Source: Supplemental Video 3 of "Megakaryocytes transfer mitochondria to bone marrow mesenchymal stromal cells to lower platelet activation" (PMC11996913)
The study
The authors coculture megakaryocytes (MKs, the cells that make platelets) with mesenchymal stromal cells (MSCs), from mice and humans, and test whether mitochondria pass between them in either direction, and whether this bears on platelet activation, in health and in sickle cell disease.

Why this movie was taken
It is the healthy-donor human coculture, shown as a close-up of a larger field. MKs derived from human umbilical cord blood CD34+ cells were pre-labelled with the mitochondrial dye Mito Live Orange, then cocultured with bone marrow MSCs from a healthy donor. The MSCs were not labelled and received no drug. The only displayed signal, magenta, is the mitochondrial dye. Live confocal imaging, 63x oil objective, deconvolved. Three panels: XY (large), YZ (right) and XZ (bottom); arrows mark the coverslip side in the YZ and XZ views. One image every 30 s; the printed clock runs from 00:00:00 to 02:51:30 (h:min:s). Scale bar 25 µm.

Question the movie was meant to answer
Where is the dye-labelled mitochondrial signal in the coculture, and does its distribution change over about three hours?

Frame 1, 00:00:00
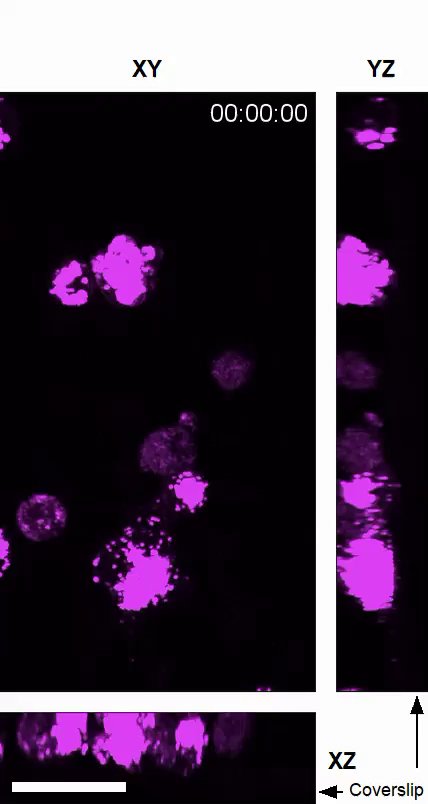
Two cell types share this dish, but only one is marked. The megakaryocytes (MKs), grown from cord-blood CD34+ progenitors, carry a dye in their mitochondria; the marrow stromal cells (MSCs) are unlabelled, so their outlines cannot be seen. In marrow, MKs mature against stroma and load mitochondria into the platelets they release, where these organelles support energy supply and activation. Mitochondria can pass between other cell types through nanotubes, vesicles or direct contact. The experiment asks whether MK mitochondria reach the stroma, which would appear as dye in places no MK occupies.

At the start, most of the dye is still packed in discrete rounded cells about 8–20 µm across, fairly small for MKs, as is usual for cord-blood cultures. Some MKs hold dense, saturated mitochondrial masses, one curved around a dark space that is probably the nucleus. Others are dim and grainy, perhaps from poor loading or low membrane potential. The lowest large cell already has separate puncta scattered around its mass; these may be its own peripheral mitochondria or material in a neighbour. In side view the signal sits away from the coverslip, leaving a dark zone beneath where flattened MSCs probably lie. Dye in that zone would be the informative change.

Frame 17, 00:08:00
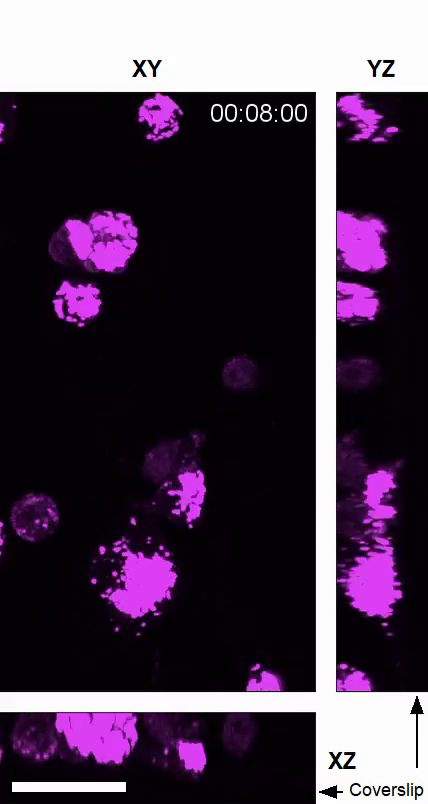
The upper MKs behave as loosely attached, rounded cells that roll against one another, while the two bright clusters lower down keep their places. The small MK with curved mitochondria touches its large neighbour by 1:30, then turns and separates by 4:00. No dyed strand is left between them, so the contact gives no evidence of transfer. The large mass then resolves into a lobed mass beside a wedge capped by a dim dome. It is probably two overlapping MKs turning apart, one with its mitochondria crowded beside the nucleus; no sign of division is visible. Another MK enters from 4:00, seemingly settling from the side away from the coverslip.

The lower clusters reach slightly closer to the coverslip, and the smaller has elongated and lost signal from its upper side, perhaps settling onto stroma. Puncta still rearrange around the larger one. This stability suggests anchorage, or dye already inside an MSC, but without outlines I can't tell which. The zone nearest the coverslip remains largely dark.

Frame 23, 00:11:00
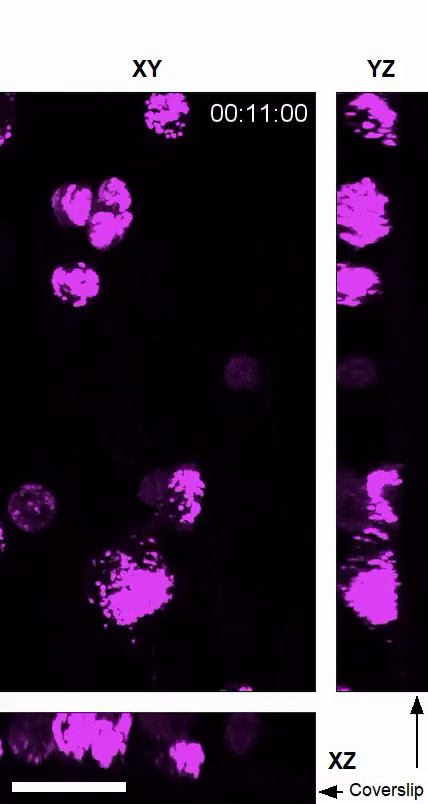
The upper MKs are still rolling against each other, and the lobed mass opens into two dense mitochondrial groups. Gaps appear by 8:30, and at 10:30 the groups curve around a darker centre that keeps some faint dye. That centre is probably the nucleus and thinly stained cytoplasm of a single MK rotating, although two adjoining cells would look similar. Together with the dim-capped neighbour, this makes three masses, so I can't tell whether the group holds two MKs or three. Division can't be excluded without a DNA marker. The MK at the lower edge drifts almost entirely out of the field, which again fits weak attachment.

The lower bright clusters stay put. The dim cell beside the smaller one slides around it, suggesting that it is a separate, less anchored cell lying farther from the coverslip. The cluster's mitochondria spread into looser clumps, and puncta keep shifting around the larger one. The zone next to the coverslip stays dark, so transfer to an MSC remains unproven.

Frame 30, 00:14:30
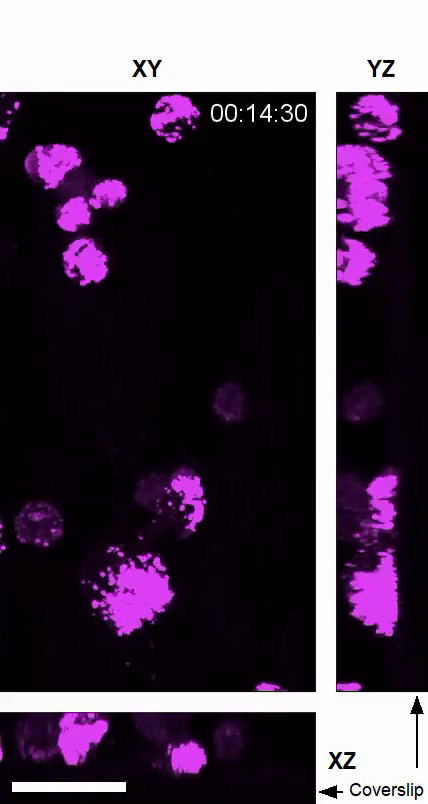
The upper MK group is loosening, with its three dense mitochondrial masses moving apart. The dim-capped mass shifts away from the other two, which are only about 7 µm across and rounded. A faint, evenly stained area is exposed among them from 12:00 and is still there at 14:30. My earlier idea of one MK turning around its nucleus is therefore less secure: the faint area could be the shared cytoplasm and nucleus of one lobed MK, or a poorly labelled cell with brighter cells attached. The small masses part and touch again without settling the question.

The small MK below turns to show a ring of mitochondria around a dark centre, probably its nucleus. It comes up against the group from 12:00, then rolls away slightly, leaving no dyed strand.

The dim cells drift the opposite way from this group, so the cells move independently. The lower bright clusters hold position while their puncta rearrange. Near the coverslip, broad elongated areas now lie barely above background while neighbouring areas do not, the first trace of dye in what are probably spread MSCs. It is diffuse and no organelle is resolved, so it looks more like escaped dye than delivered mitochondria.

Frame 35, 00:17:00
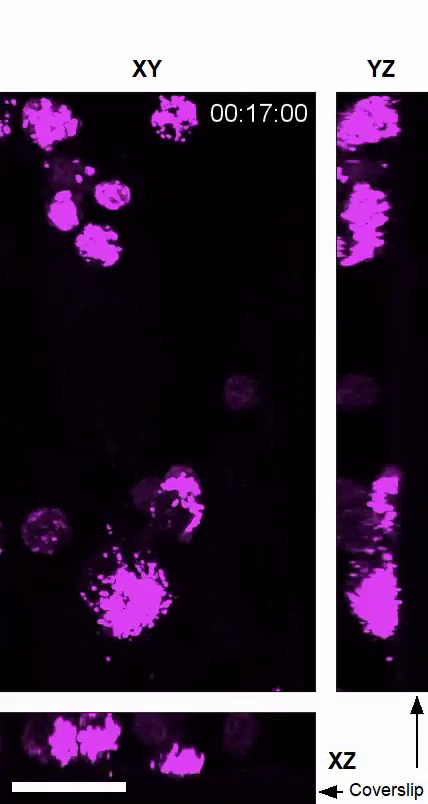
The upper group has come apart into separate cells. The two small, dense mitochondrial masses now each hold a rim of dye around darker patches and move independently, and the large mass has drifted off. The faint area left between them is a rounded, weakly stained cell of its own, so my idea of one lobed MK sharing a nucleus and cytoplasm no longer fits.

That faint cell carries a few bright puncta. One small clump bridges it and the neighbouring small MK at 15:00, then stays with the faint cell when the MK pulls clear by 15:30; more puncta show by 17:00, including on its far side. This could be material handed over at contact, but the cell's own few bright mitochondria turning into view seem at least as likely. It lies far from the coverslip, so it is probably another MK-lineage cell rather than a spread MSC.

The lower clusters remain anchored while puncta rearrange around them, and the smaller one's dye stays in a curved band. The coverslip zone is still almost dark, but the very faint haze in elongated areas persists, and a thin faint streak lies just above the smaller anchored cluster, probably mitochondria in spread stroma.

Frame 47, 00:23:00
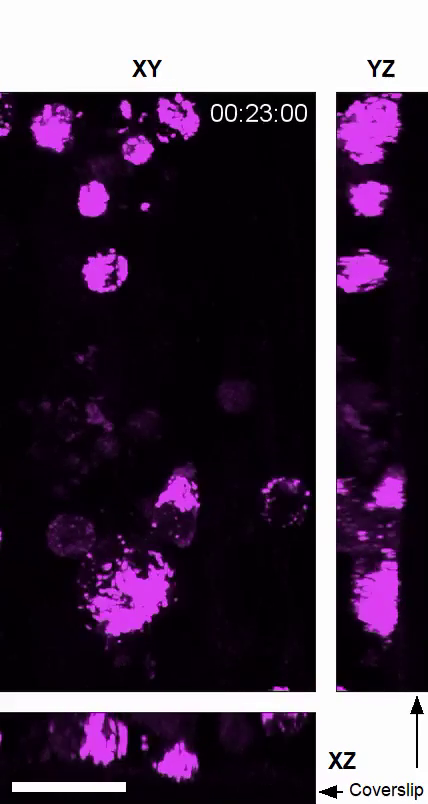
The upper MKs continue to disperse as separate cells. One small MK rolls away toward a neighbour at the top, and the larger one turns to show a mitochondrial shell around a dark centre, probably its nucleus, before pulling clear by 23:00.

The bright puncta beside the faint cell also leave it. They clump beyond its edge by 19:00, and similar bodies lie near the top MK by 22:00–23:00, with a lone body about 2 µm across near a small MK. This weakens my earlier view that they were the faint cell's own mitochondria. Free MK fragments, platelet-like particles or vesicles carrying mitochondria fit better, although I see none being shed.

A dim, patchy cluster appears by 21:00 and a ring-like cell by 22:00, both far from the coverslip, so they probably drifted in.

The lower clusters stay anchored. The larger one's mitochondria shift into a crescent, and the smaller one's gather in a cap beside a dim oval, its own cell body or the neighbour beneath. Neither visibly passes dye to an MSC, yet the faint haze near the coverslip keeps strengthening over broad areas away from both, so dye may be reaching stroma through the medium.

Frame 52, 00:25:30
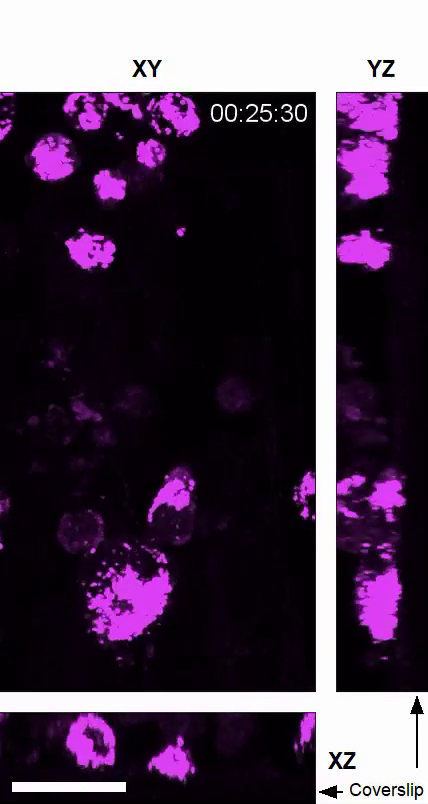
The upper MKs keep moving as individual, loosely held cells. The two small ones drift in different directions without joining, and another MK enters at the top by 25:30. The larger one turns, and side view now shows its mitochondria as a nearly closed shell around a dark centre, supporting a nucleus there. The lone dye-bearing body travels roughly 10 µm in 2.5 min away from the MKs with no visible tether, so it behaves like a free MK fragment or vesicle cluster; no cell takes it up.

The lower clusters rearrange internally while staying anchored. The larger one's mitochondria pack into a crescent, and its remaining puncta outline a rounded darker area opposite. The smaller one's cap extends into a curved band along the dim oval. Both patterns now look more like off-centre mitochondria within single MKs, probably pushed aside by nuclei, than dye spreading into neighbours, although unlabelled MSC boundaries leave this open. The coverslip zone looks dark beside the MKs but its faint haze is now about half again its starting level, without any organelle seen crossing.

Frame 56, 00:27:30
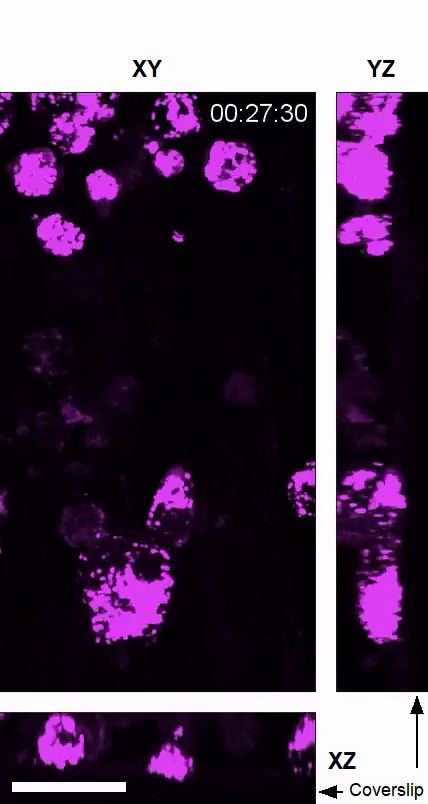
The upper MKs keep moving as loosely held cells, and a large one appears among them within 30 s at 26:00. It probably settled from farther above the coverslip. It turns to show mitochondria around a dark centre, probably its nucleus.

A small dye-bearing body leaves the edge of an upper MK by 26:30, touches the small MK below at 27:00, and lies beside it at 27:30. This could be a free fragment or vesicle cluster making contact, but it stays distinct, so uptake isn't shown. The earlier lone body changes shape as if tumbling, yet moves only 1–2 µm overall, perhaps because it has caught on an unlabelled surface.

In the lower large cluster, puncta now ring a sharper dark area about 7 µm wide. In the smaller one, puncta extend down both sides of the dim oval. Both favour mitochondria rearranging around a nucleus or other excluded compartment within single cells. Faint haze and a few short streaks remain near the coverslip; they are too weak to show whether the presumed MSCs hold dye or organelles.

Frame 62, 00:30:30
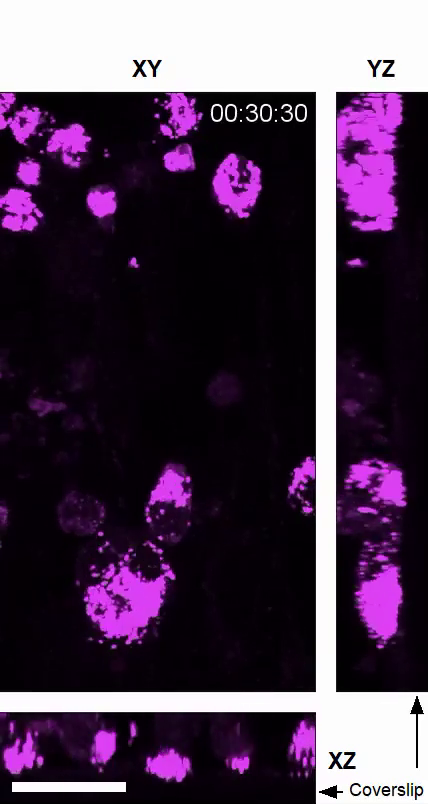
The upper MKs still drift as separate, weakly held cells: one leaves the field by 29:00, another follows it sideways, and a small MK enters among them. The largest one turns to show its mitochondria as a shell around a dark centre, as seen before.

The dye-bearing body between two upper MKs rests on the smaller one at 28:30, is separate again by 29:30, lies back toward the larger one at 30:00, and can't be followed after that. This contact therefore looks reversible, with no clear uptake.

The lone body isn't caught on a surface, as I suggested. It moves about 11 µm in one minute, partly doubles back, then moves off again, and spreads into a short row of puncta at 29:00. Such wandering fits a free MK fragment or vesicle cluster carried by fluid, rather than directed transport along a nanotube.

The lower anchored clusters keep their off-centre mitochondria and dark compartments. Near the coverslip, faint streaks lengthwise to the field are now visible between the upper MKs and the anchored pair, probably dye in elongated MSCs, though no MK mitochondrion is seen entering them.

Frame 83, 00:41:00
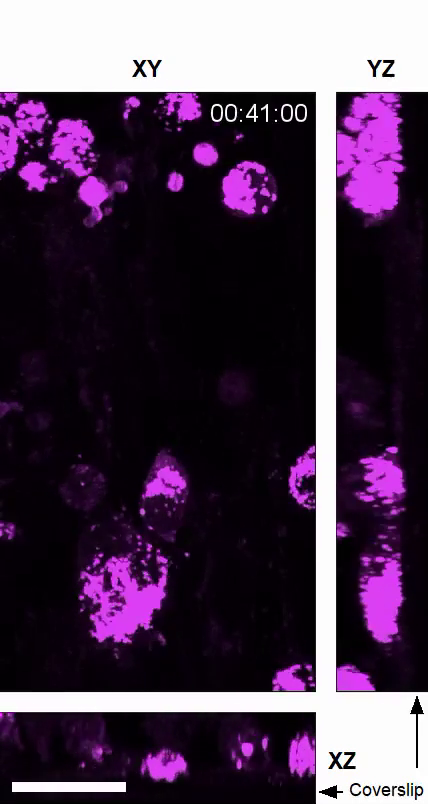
Two small upper MKs now seem to be fragmenting or budding, the first direct hint of where the free dye-bearing bodies come from. One, compact with a fainter cap at 30:30, becomes two-lobed by 34:00, and by 37:00 a smaller body has pulled free. By 41:00 the two are rounded, unequal bodies about 4 and 5.5 µm across. This fits fragment shedding or apoptotic break-up better than even division, though two overlapping bodies parting would look similar.

The second has a dim knob below it at 30:30, gains another on its side by 34:00, and both lengthen to several micrometres. Their mostly even dye suggests cytoplasm-filled blebs; early proplatelets or attached fragments are also possible. The wandering body moves up to the lower knob, touches it at 33:00–33:30 and is gone at 34:00. Puncta reappear beside the knob at 35:00 and 38:30, perhaps the same body, so sticking is as likely as uptake.

The lower anchored MKs keep rearranging. The smaller one's mitochondria sit as a band between a dim pointed tip and the dim oval, supporting a single cell. The haze near the coverslip has roughly doubled since the start, in elongated streaks that include areas touching no MK.

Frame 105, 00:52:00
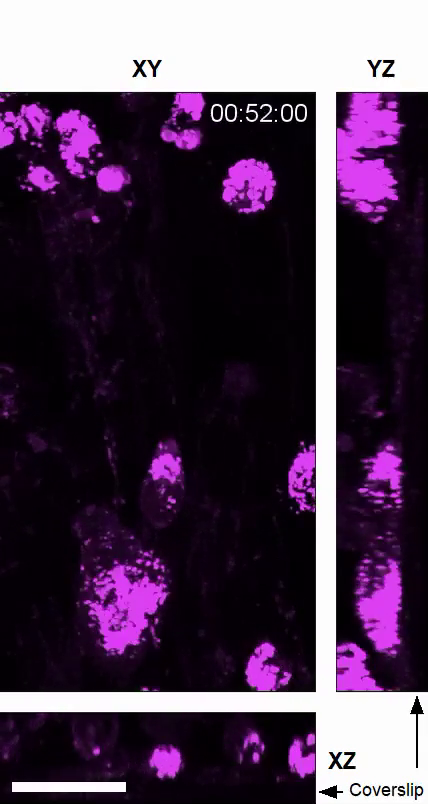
One small MK has shed a fragment, the clearest view so far of how free dye-bearing bodies arise. Its lower knob is joined at 41:00–42:30, parts between 43:00 and 44:30, then tumbles nearby as a dim body 5–6 µm long with a bright spot at one end. That fits a cytoplasmic fragment carrying one or a few mitochondria, though a loosely stuck particle could separate the same way, and the bright spot could be a body that stuck to the knob earlier. The side knob stays attached. The unequal bodies that parted earlier touch again from 45:30, separate briefly and re-touch, so they cohere only loosely.

The dye near the coverslip now resolves into structure. Weak, elongated streaks become clearer between the MKs, and a beaded strand about 15 µm long sharpens above the large anchored cell by 48:30; side view shows a faint layer near the coverslip. These are probably mitochondria aligned in spread MSCs. MK-derived mitochondria are possible, but such widespread weak staining could equally be leaked dye or autofluorescence, and no organelle is seen crossing over.

The large anchored MK holds position as a dim grainy cell moves up against its dim, mitochondria-poor dome by 48:00–50:00.

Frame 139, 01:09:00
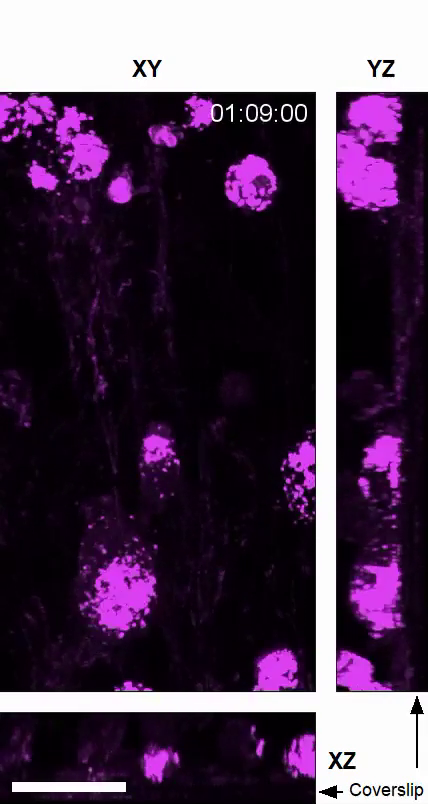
The stromal layer now carries more dye. Faint beaded filaments between the upper MKs and the anchored pair multiply and sharpen, especially from 01:00:30, into long, roughly parallel tracks spanning about 40 µm, while the weak layer near the coverslip strengthens by about half in side view. This shape fits mitochondria strung along microtubules in spread MSCs. The dye may have arrived inside MK mitochondria, but free dye leaking from MKs and collecting in the MSCs' own polarised mitochondria would also give such a gradual, widespread rise. One strand lines up with the top of the large anchored MK, yet no organelle is seen crossing.

The dim grainy cell stays overlapped with the large anchored MK's mitochondria-poor dome. Puncta lie across the joint dim area by 00:57:30–01:00:30 and its border can no longer be drawn, so I can't tell which cell owns them. The smaller anchored MK keeps its dense cap as its dim oval fades slightly, and it creeps about 4 µm toward the upper MKs. Above, a compact MK drifts away and back, and the unequal bodies part once more around 01:03:30 before touching again.

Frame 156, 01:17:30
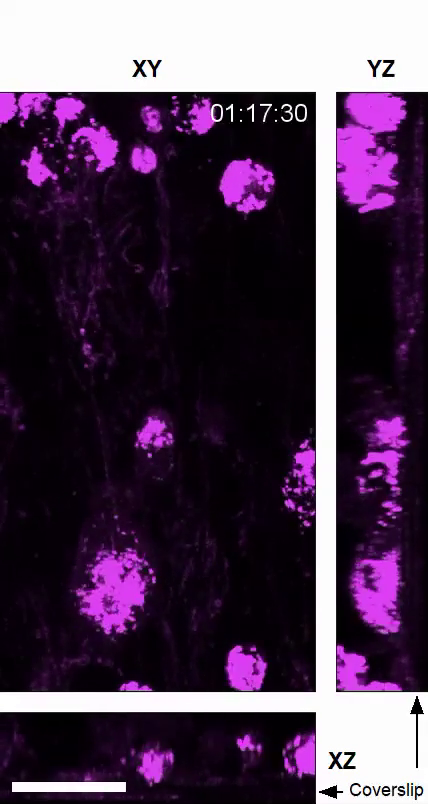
The weakly stained layer now behaves like a living mitochondrial network. Its threads sharpen, bend and shift between frames: one isolated thread, up to roughly 8 µm long, curls into a hook at 01:12:00 and is S-shaped by 01:17:30. Such flexing makes plain autofluorescence unlikely and favours mitochondria moving in spread MSCs, though whether dye or whole organelles arrived remains open.

Brighter puncta at the lower end of one track move several micrometres along it at around 1 µm/min, slow for sustained motor-driven transport. They lie near the coverslip in side view, whereas a bright speck at 01:16:00 lies well above the layer, so is probably still free. A thin strand lines up with puncta above the large anchored MK, but no organelle is seen crossing it.

Above, a small MK's faint side arm toward a stromal strand is gone by 01:17:30 as the cell rounds and drifts off, so that contact was transient or mere overlap. The smaller anchored MK shifts about 3 µm, so its attachment isn't rigid.

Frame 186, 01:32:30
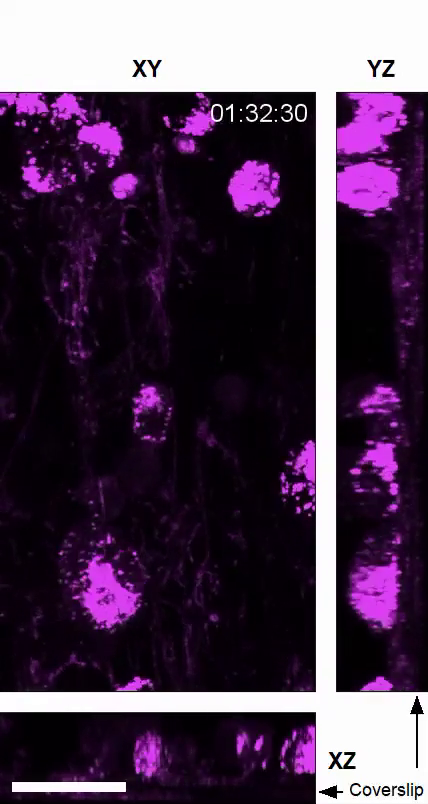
The faint network in the presumed MSCs keeps remodelling as its dye gets slightly stronger. One track runs almost continuously for roughly 50 µm by 01:22:30, passing beside the smaller anchored MK, and another gains brighter puncta from 01:25:00. A curved thread straightens, meets the long track around 01:25:00, then bends into an arch by 01:27:30. Mitochondria bending and touching along the cytoskeleton would do this, though fusion can't be resolved. Puncta appearing in the track could be delivered organelles, but local swelling, or mitochondria moving into the imaged volume, is as likely.

The smaller anchored MK travels about 7 µm toward the upper group, so it is migrating or being carried along the stroma rather than anchored. Both lower MKs show dense mitochondria beside a dark area ringed by puncta, clear from 01:25:00, probably mitochondria displaced by the nucleus. A separate, evenly faint round cell about 11 µm across comes into view just behind the smaller MK, so part of the dim oval seen earlier may have been this neighbour. The strand above the larger MK persists, without visible transfer.

Above, two small MKs meet near 01:22:30 and part by 01:25:00; one then overlaps a larger MK and separates by 01:32:30, so these contacts remain brief.

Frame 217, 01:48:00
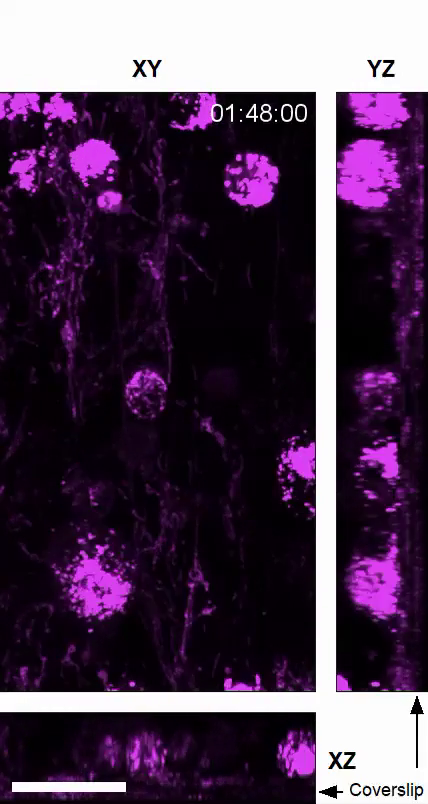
The presumed MSC mitochondrial network is taking on more dye and reorganising. On one track the filaments open into a loop roughly 10–13 µm across around 01:37:30–01:43:00, perhaps skirting an excluded compartment; at 01:48:00 they are still splayed, while a denser bundle forms below the loop. Beyond the larger lower MK, a strand about 20 µm long sharpens. Gradual brightening across separate tracks, including some touching no MK, favours leaked dye entering resident mitochondria, although earlier organelle transfer remains possible.

Both lower MKs lose their strongly off-centre pattern. The smaller one's dense cap breaks into puncta spread around a rounded outline from about 01:40:00, and the larger one's puncta fill its dark area. Mitochondria dispersing or the cells turning could do this, so the dark compartments are weaker evidence for nuclei than I suggested. The smaller MK also dims, perhaps through unstacking, dye loss or depolarisation.

Above, a small MK puts out a dim knob at 01:47–01:48, from which a fine dyed thread points to the nearest stromal track. It is a candidate bridge, but it may be a stromal mitochondrion lying beneath, and no organelle moves along it.

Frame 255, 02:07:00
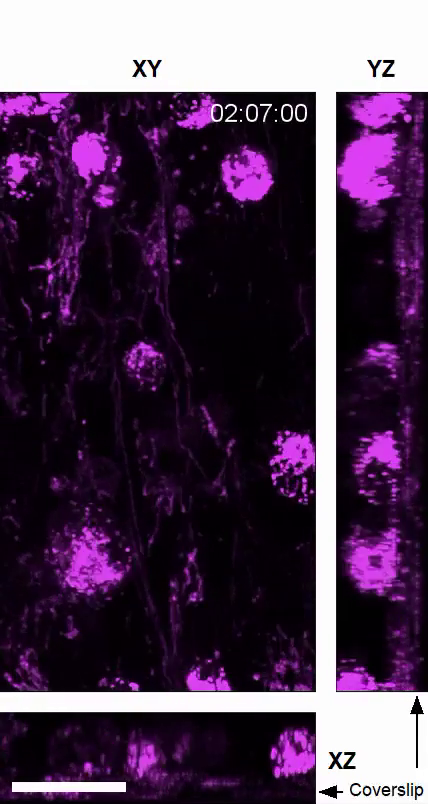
A fine dyed thread about 10 µm long joins, in projection, the dim side of a small upper MK to the neighbouring stromal track at 01:50:30–01:52:30. It is off the MK by 01:54 and gone by about 01:56 as the MK turns and moves. This is the best candidate for an MK–MSC bridge so far, but no bright body travels along it, and a stromal mitochondrion passing beneath the MK would look the same.

The presumed MSC mitochondria are reorganising into longer, sharper threads. By 02:07:00 one fine, nearly continuous line runs about 70 µm, passing beside both lower MKs. It probably represents long mitochondria, or several end to end, along microtubules in spread stroma. Further along, a branched strand opens into two arms by 01:51:00, then loses its long tail and is a compact tangle about 12 µm long by 02:07:00, consistent with mitochondrial retraction, fragmentation or movement out of view.

The smaller lower MK's mitochondria return to a one-sided cap at 01:54:30–02:00:30, then spread again, which favours turning or reversible rearrangement. Both lower MKs shift about 5–6 µm the same way, several times farther than the stromal layer, so they creep or are carried over it.

